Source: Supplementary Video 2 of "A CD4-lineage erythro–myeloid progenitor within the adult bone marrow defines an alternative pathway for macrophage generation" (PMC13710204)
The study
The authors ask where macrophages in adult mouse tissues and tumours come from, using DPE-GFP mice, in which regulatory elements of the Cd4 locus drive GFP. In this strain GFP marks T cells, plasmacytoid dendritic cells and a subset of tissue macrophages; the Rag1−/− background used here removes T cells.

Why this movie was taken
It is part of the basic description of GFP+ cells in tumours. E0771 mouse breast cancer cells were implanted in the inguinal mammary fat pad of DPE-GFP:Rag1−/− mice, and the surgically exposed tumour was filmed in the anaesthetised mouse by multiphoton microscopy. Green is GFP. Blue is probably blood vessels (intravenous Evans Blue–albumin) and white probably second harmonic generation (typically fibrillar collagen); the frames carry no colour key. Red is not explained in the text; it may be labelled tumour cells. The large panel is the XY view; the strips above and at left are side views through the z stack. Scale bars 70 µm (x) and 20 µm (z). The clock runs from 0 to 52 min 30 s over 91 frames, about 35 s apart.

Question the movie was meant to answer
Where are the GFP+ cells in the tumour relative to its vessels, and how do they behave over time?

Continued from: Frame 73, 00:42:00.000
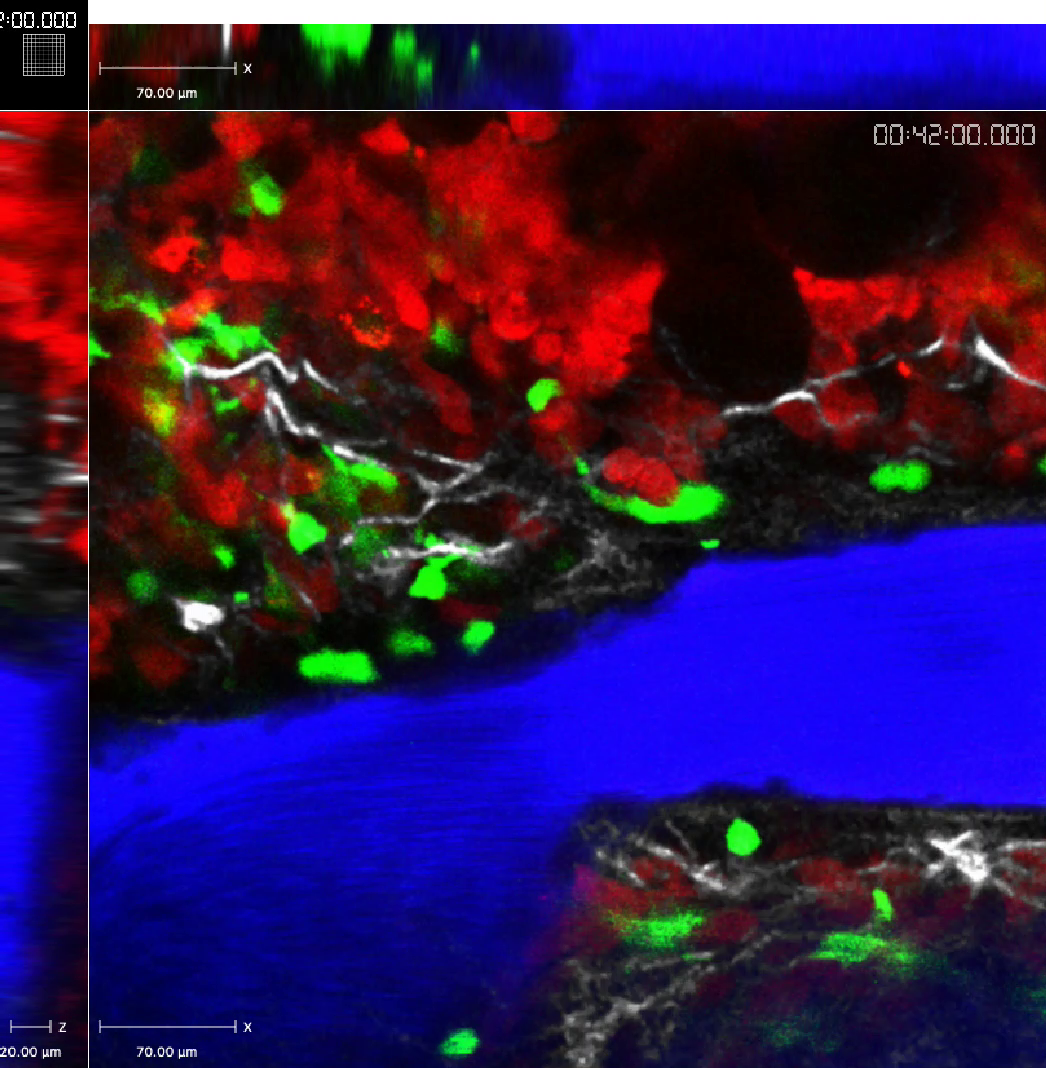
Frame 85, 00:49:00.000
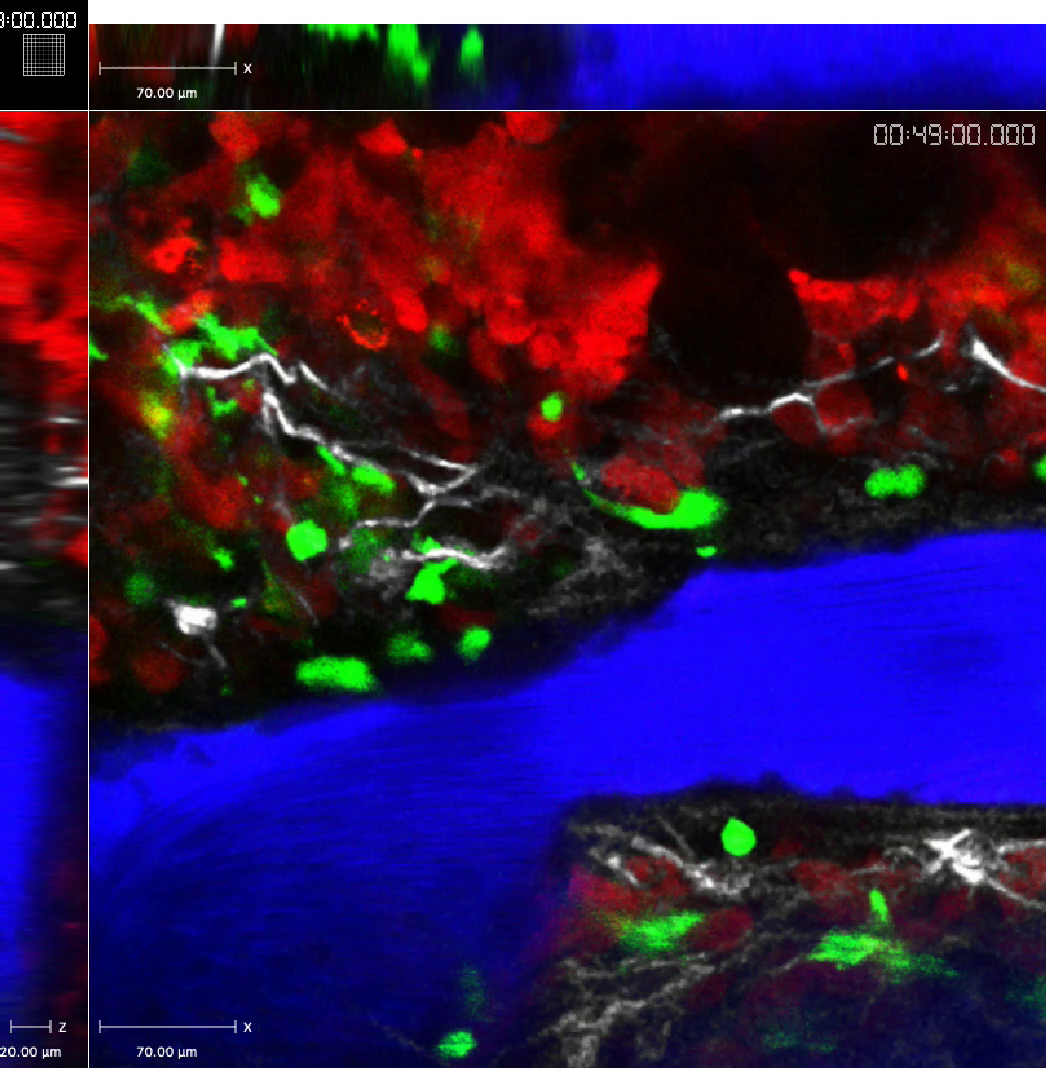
The vessel narrows visibly while the GFP+ cells keep reshaping around it. Its lumen loses about 5–8 µm of width between 42 and 49 min, and the cells against its wall ride inward with the tissue. Smooth-muscle constriction, lower filling pressure or swelling of the surrounding tissue could each do this.

One GFP+ cell deeper in the tumour, seen bending into a crescent before, is now moving. From about 45.5 min it elongates toward the vessel, and by 49 min it has gathered into a smaller, rounder body roughly 6–7 µm away, flanked by tumour signal. It is probably squeezing between or over tumour cells, though part of it may have left the imaged depth. Its renewed overlap could reflect close contact or stacking, and does not establish uptake.

The earlier migrant withdraws its thin process by about 45 min and rounds up without setting off again, so actomyosin contraction has probably retracted a tail or failed probe. The large GFP+ cell cupping tumour cells keeps thinning along one side while its bulk stays at the opposite end, and its slender process still reaches the next tumour cell.

The collagen-linked cell keeps its neck, now for nearly 20 min. The two-lobed body remains joined, with no separation. No cell visibly crosses the vessel wall.

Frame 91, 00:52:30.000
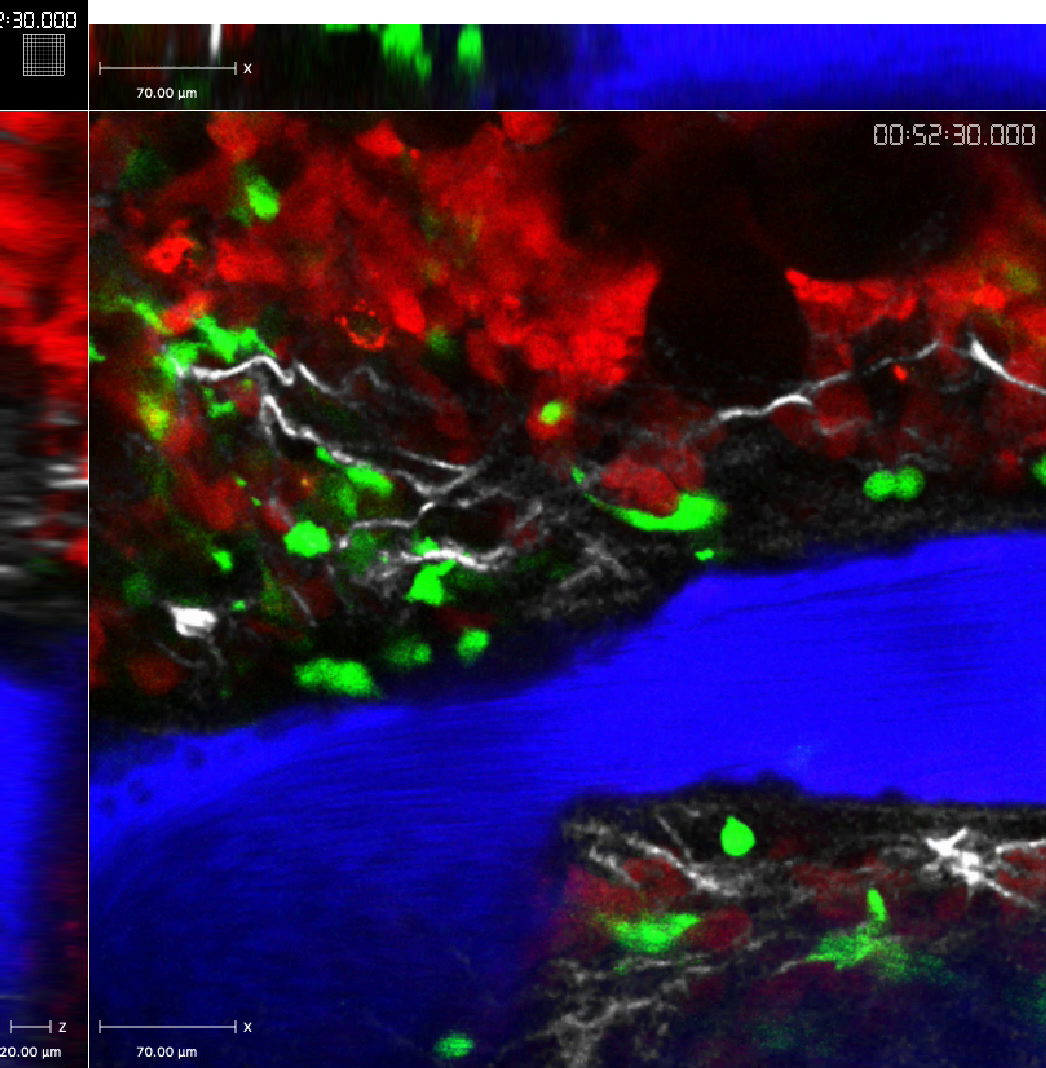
The GFP+ cells end the movie reshaping in place, with the cell deeper in the tumour settling rather than travelling on. It shifts only about 3 µm, while tumour signal comes to surround its compact body. It has probably wedged into or against a tumour cell, but stacking in depth would look the same, so neither uptake nor engulfment is shown.

In the perivascular sleeve, the two-lobed body still has two rounded lobes that remain joined at a constant spacing, most like two touching cells. An elongated neighbour by the vessel keeps its bulk at one end and a tapered tip, and the collagen-linked cell keeps its neck, now for over 20 min. The vessel narrows by a further 2–4 µm, drawing the sleeve cells inward with its wall.

Inside the vessel, several round, tracer-excluding shapes about 10 µm across linger near the wall for minutes. They are probably GFP-negative leukocytes adhering to endothelium, since freely flowing cells would be gone between frames. None visibly crosses.

Across 52 min, most GFP+ cells behaved as residents of sleeve and tumour, with brief migration in a few. Their origin remains untested here.

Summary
GFP+ cells, expected here to be macrophages or plasmacytoid dendritic cells, occupy two neighbouring habitats. Compact or elongated cells lie in the tumour-cell-poor sleeve around a large vessel, and extended cells lie among presumed tumour cells and collagen. Most hold position for 52.5 min and remodel their outlines. Many shifts of sleeve cells, up to about 10 µm, are carriage with the vessel wall, because the lumen narrows by roughly 10–17% along its well-defined stretch, mostly after 28 min.

A few move in bouts. One cell probably squeezes between tumour cells: its column thins by 3.5 min, its front runs toward the vessel at roughly 4 µm/min until about 14 min, then it forks and turns sideways by 21 min, and afterwards only creeps about 10 µm toward the vessel. Some GFP stays at its starting point, as a left-behind tail or another cell. A second extends nearly 20 µm along collagen from about 22 to 28 min, then stalls. From about 29–31 min a perivascular cell appears linked to fibre-associated GFP. A cell deeper in the tumour shifts about 6–7 µm around 45–49 min. Adhesion, protrusion and actomyosin contraction probably drive these changes. Overlap with tumour signal comes and goes, and that signal falls by about half, probably by bleaching, so uptake is unproven.

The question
The movie answers partly. At 0, 28 and 52:30, GFP+ cells are in the sleeve on both sides of the vessel and among tumour cells farther away, and a small GFP+ body stays against the vessel wall throughout. Another stays at the far edge of the tracer-filled region, where its depth relative to the vessel is unclear. Comparing 0, 14 and 28 min shows that most cells stay while a minority migrate; 42 and 52:30 show mainly reshaping. The mix resembles other mammary tumours, where motile new arrivals and sessile perivascular macrophages coexist (PMC5946803). No GFP+ cell visibly crosses the wall. One field over 52 min cannot exclude rarer or slower entry, separate macrophages from plasmacytoid dendritic cells, or reveal origin.

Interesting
1. Round, tracer-excluding shapes sit inside the vessel from the start, clearest at 52:30, and a mound of them appears along one wall by about 24 min, before most of the narrowing. They could be GFP-negative leukocytes adhering, perhaps because of surgical exposure, and the narrowing could reflect constriction or falling blood pressure. The narrowing is clear at several depths; the cell identity is moderately likely. Intravenous anti-CD45 or anti-Ly6G with faster imaging, blood-pressure recording and varied time after surgery would test this.

2. One tumour-signal region deep to the collagen shows bright puncta around a dark centre from the first frame. It stands out as a ring only as the surrounding diffuse signal fades, while the puncta stay bright. It could be a dying cancer cell, a phagocyte carrying tumour material, or stable autofluorescent granules. The pattern is clear but its cause is not. A caspase or annexin V reporter, a macrophage label and spectral imaging would separate these.

3. A large GFP+ body cups the same tumour cells throughout while thinning on one side, and from about 32 min appears joined to a thin, beaded process on a neighbouring tumour cell. Sustained contact could allow signalling or nibbling, though it may be two cells. Contact is likely, function a guess. Membrane labels, high-resolution z stacks and sorting for tumour fluorophore within GFP+ cells would test it.

